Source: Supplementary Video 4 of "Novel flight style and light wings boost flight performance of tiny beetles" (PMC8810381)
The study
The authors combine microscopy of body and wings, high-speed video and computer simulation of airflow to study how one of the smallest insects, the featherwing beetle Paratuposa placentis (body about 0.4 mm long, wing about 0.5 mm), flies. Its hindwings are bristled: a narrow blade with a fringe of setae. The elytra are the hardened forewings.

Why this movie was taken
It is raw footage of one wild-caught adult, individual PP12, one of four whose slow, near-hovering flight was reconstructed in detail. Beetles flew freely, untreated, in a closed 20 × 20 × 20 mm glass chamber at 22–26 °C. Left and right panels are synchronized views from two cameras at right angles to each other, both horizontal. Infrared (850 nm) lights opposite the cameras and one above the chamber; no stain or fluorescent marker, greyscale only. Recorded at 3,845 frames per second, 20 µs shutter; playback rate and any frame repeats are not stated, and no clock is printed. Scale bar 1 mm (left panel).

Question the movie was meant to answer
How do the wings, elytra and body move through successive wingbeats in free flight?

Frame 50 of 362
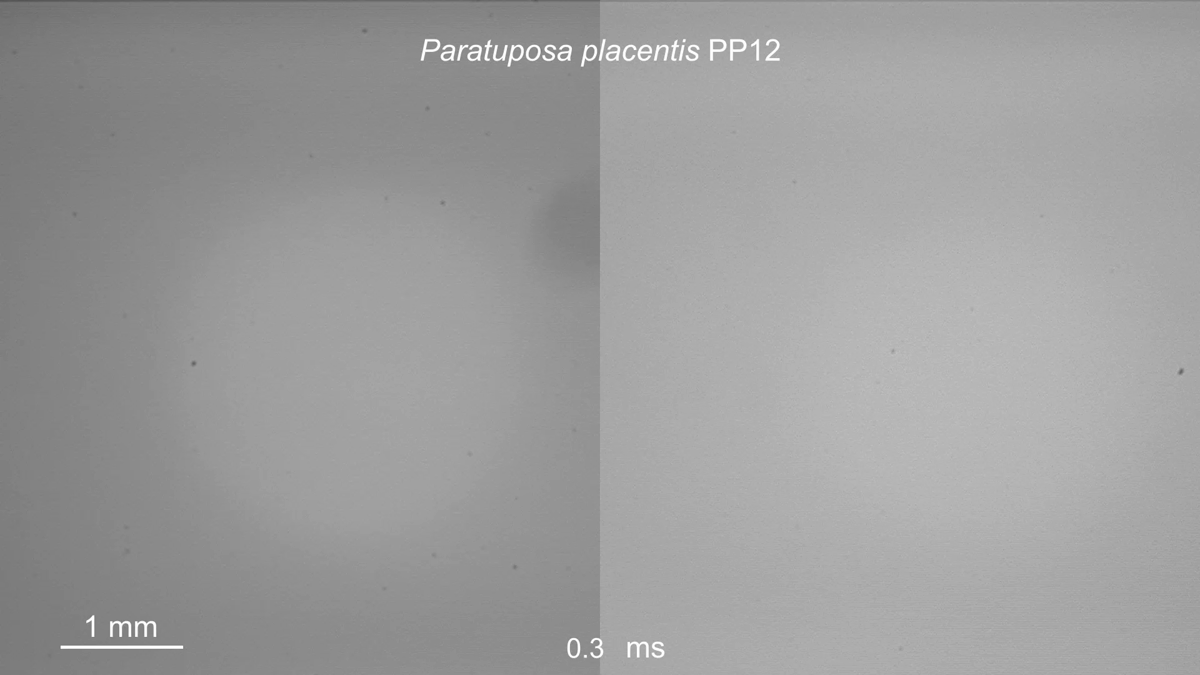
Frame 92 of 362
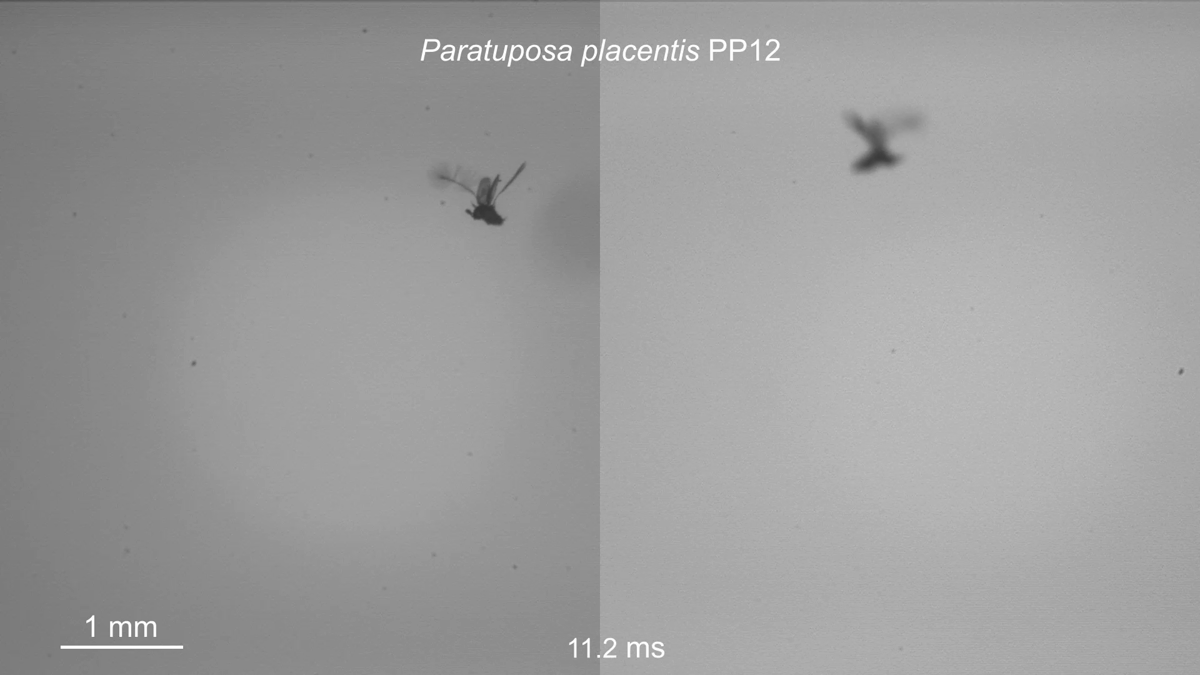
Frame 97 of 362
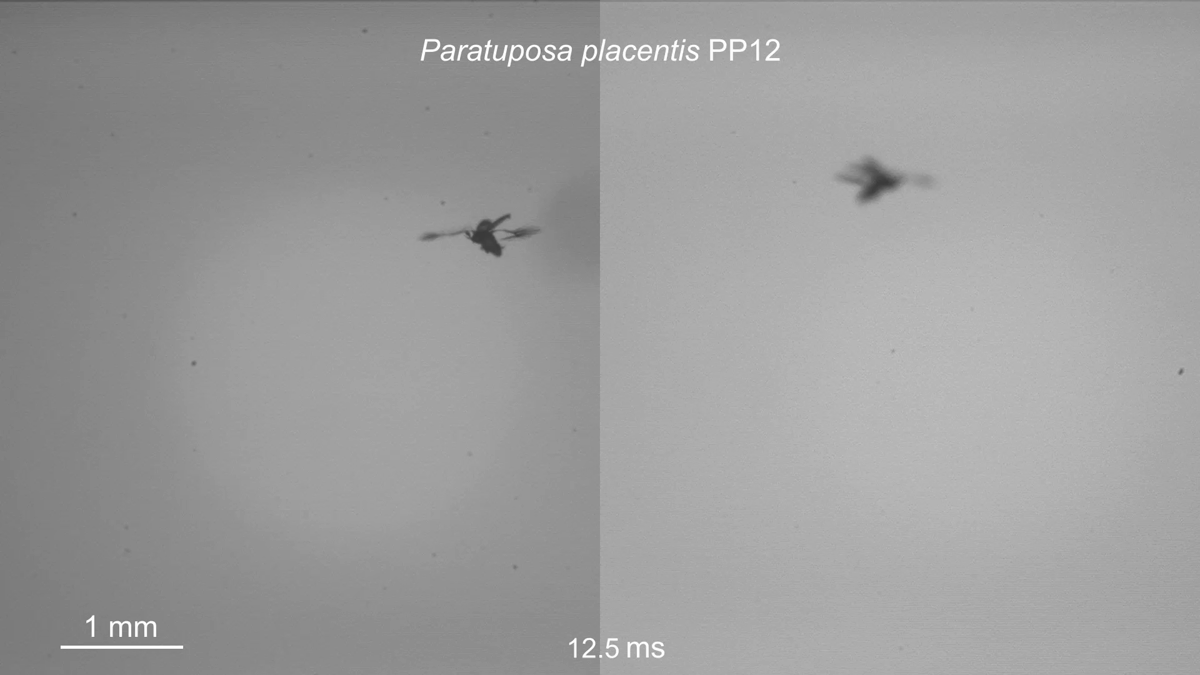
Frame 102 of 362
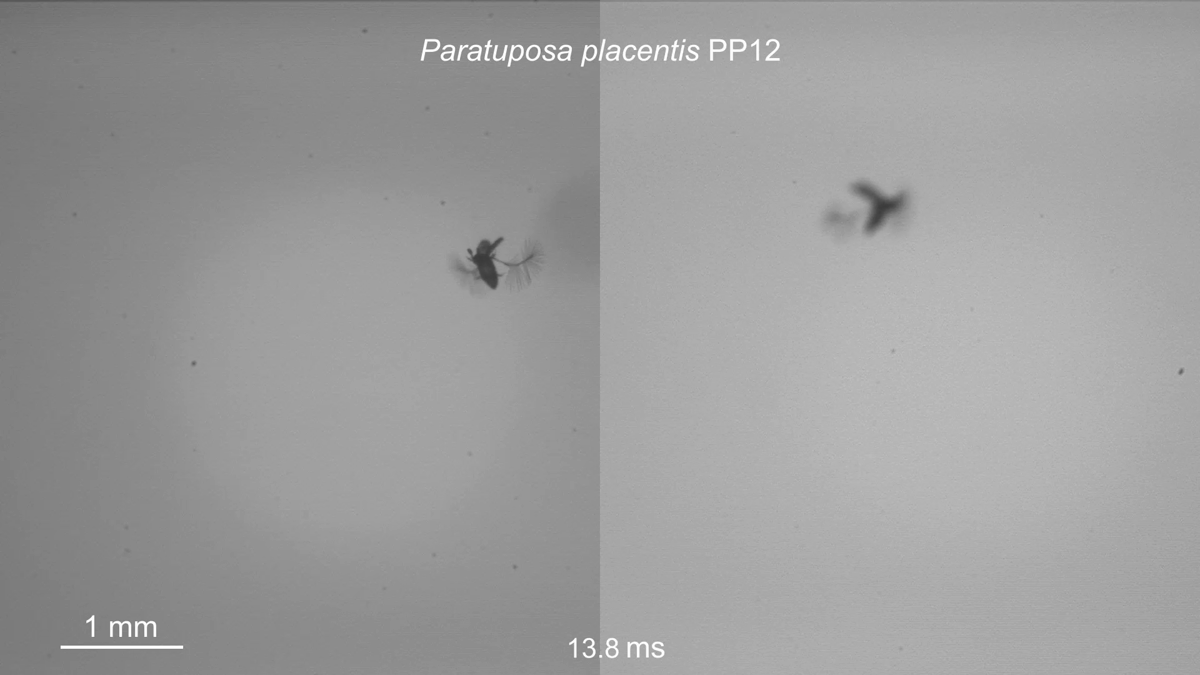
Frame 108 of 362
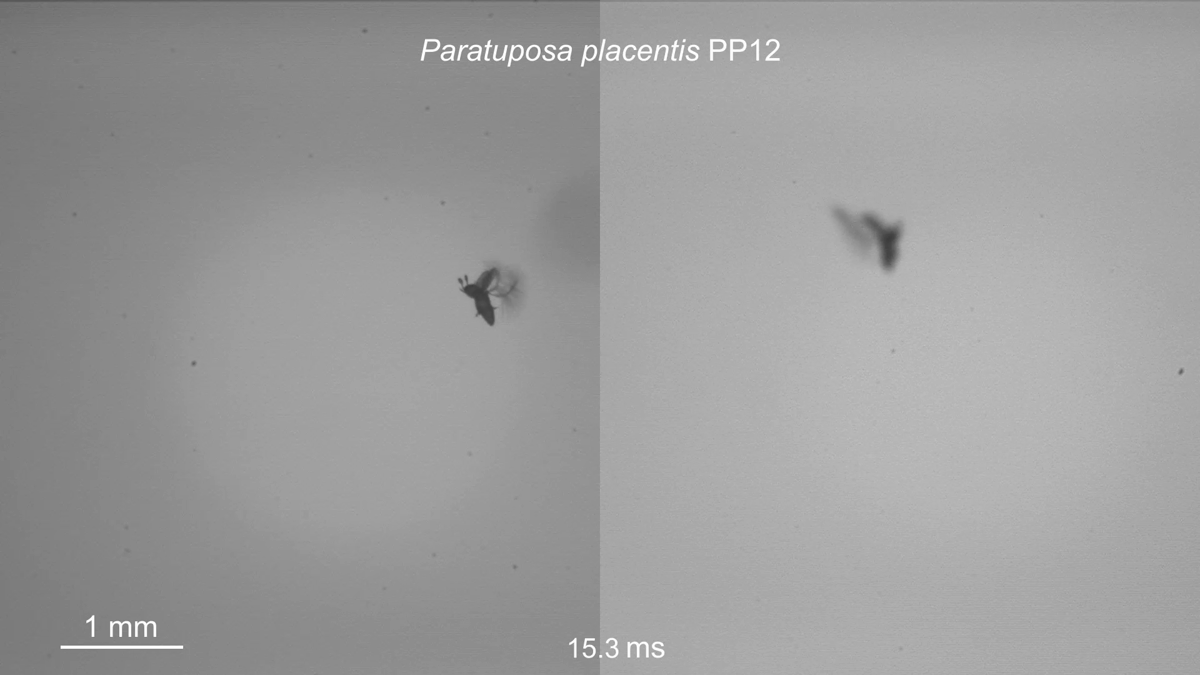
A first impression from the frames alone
Flight is interrupted by a wings-up parachuting glide and restarted with one fast downstroke. Seen: from about 2.1 to 11 ms both bristled wings stay in a raised V while the body falls 16-19 cm/s. They then swing down to level within about 1.3 ms. The pause exceeds one and a half of the later 5.4 ms beats. Speed rises by only about 3 cm/s where free fall would add about 9 cm/s, so drag is inferred to carry roughly two thirds of the weight. The background describes near-hovering flight and does not mention a passive phase. A bristled wing that works as a drag body even when still could let so small an insect rest, descend or save energy between bouts. The beetle already enters near this steady speed, so the pause probably began earlier. The restart trigger is unknown.

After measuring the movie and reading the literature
Falling tiny beetle skips wingbeats, wings still move
In one of four filmed flights, a falling featherwing beetle shows no normal wingbeat for about 9 milliseconds, but its wings are not held still: they close partway and reopen before normal beating starts.

The movie opens on a beetle dropping into view head-down with its elytra raised. The first reader saw the wings parked in a V until one quick downstroke restarted flight. About half survives, for one event in one of four raw movies.

First, what could not be tested. The onset lies above the image, muscle activity is invisible, and there are no dropped dead beetles. Whether the drop is passive is therefore open. The one test that could be run, a full-rate look for wing movement, went against the claim of still wings.

What is seen is a missing normal beat. Normally the wings sweep from a clap behind the back to a near-clap in front and return about every 21 frames, with the elytra swinging too. Here the wing image stays above the body for 37 frames, 9.6 ms. The two-view measure never exceeds 12 frames later in this flight, or 7, 6 and 9 in the other three. It is not flawless: the blurred right view alone gives runs of 19 and 21 frames elsewhere, one movie rests on a single view, and the measure depends on posture. Meanwhile the body sinks at 0.16-0.2 m/s in both cameras.

The wings do move. The distance between their tips falls from about 1.17 mm at 6 ms to 0.51 mm at 8 ms and rises to 1.33 mm at 12.5 ms, a pattern that holds at all nine settings tried. The apparent restart is the end of an opening lasting about 4 ms, slow beside a normal stroke.

Two causes remain nearly level. While closing, the tips hardly move vertically as the body falls, as trailing wings would; a crude drag estimate makes wing drag plausible. But a slow active stroke looks the same, the wing-spread peaks lie about 25 frames apart, close to one beat, and the body rights itself from head-down to head-up. A fall or collision in a crowded chamber may have started it. The two-thirds drag figure is not secure: the cameras give 60% and 106%. Rest and energy saving are untested.

The source paper's figures that include this beetle plot regular cycles only, and its searched text and supplements do not describe the drop. Non-flapping parachuting is already stated for thrips, so what is left is a single beetle case with measured wing motion. Recordings that include the onset, and dead beetles dropped with free or fixed wings, would decide between passive folding and a slow stroke.

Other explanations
(1) A slow, reduced-amplitude active stroke while righting from nose-down: about 40%. FOR: body enters head-down, levels, and is head-up by about frames 102-106; spread extremes near one beat apart; a speed peak near frame 92 in the smoothed trace fits the later 20-21-frame rhythm, though the detrended trace puts it at 87, with the next at 112. AGAINST: elytra show no swing in sampled frames 80-92, though that covers only about half a beat. (2) Disturbance as the sole account, such as a fall from wall or ceiling, take-off, collision or another beetle's wake: about 14%; plausible as trigger for either reading, since 20-30 beetles shared a 20 mm chamber and the start is unfilmed. (3) Splice, frame repeats or playback change: about 1%; excluded by clock, frame differences and continuous motion in both cameras. (4) Motionless wings in a V: rejected for frames 72-97.

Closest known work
Nearest: PMC13393910 (opened by keyword) states that thrips move through air without flapping, wings acting as parachutes to slow descent, citing Santhanakrishnan et al. 2014 (not opened). Same: bristle-winged microinsect descending without normal flapping. Left as new: one event in a beetle, with wing motion measured frame by frame and wings that close and reopen. PMC7547253 (opened): free-flight speeds of Ptiliidae, P. placentis median 0.13, maximum 0.31 m/s; no gliding or wing pause in the text returned; 60-300 fps cannot resolve it. PMC8810381 (source, opened): regular cycles only. PMC13435816 (opened by keyword): glide ratio of the P. placentis wing in a quasi-steady model, no observed descent. PMC10006064 (opened by keyword): passive wind drift as background. PMC13207286 (abstract only): dragonfly free-fall recovery, a similar fall-then-recover sequence in a large insect.

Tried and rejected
Held-still V: rejected at all nine settings. One fast restart stroke within 1.3 ms: rejected; opening is continuous from about frame 82. Drag fraction from acceleration: unreliable, views disagree and short windows exceed g. Repeat in PP2, PP4, PP5: none (0 of 3); the same measure recovers their regular beats, with PP5 on one view and patchy speed peaks. Right view alone: a weaker separator, runs of 19 (PP12, later) and 21 (PP2) frames against 31. Elytra still for the whole drop: narrowed to a measured 80-92 plus visual impression; at 76 the lobe was at 60-75 deg and at 96 none was found. Frames 50-61: not testable. First loading attempt failed on an import.

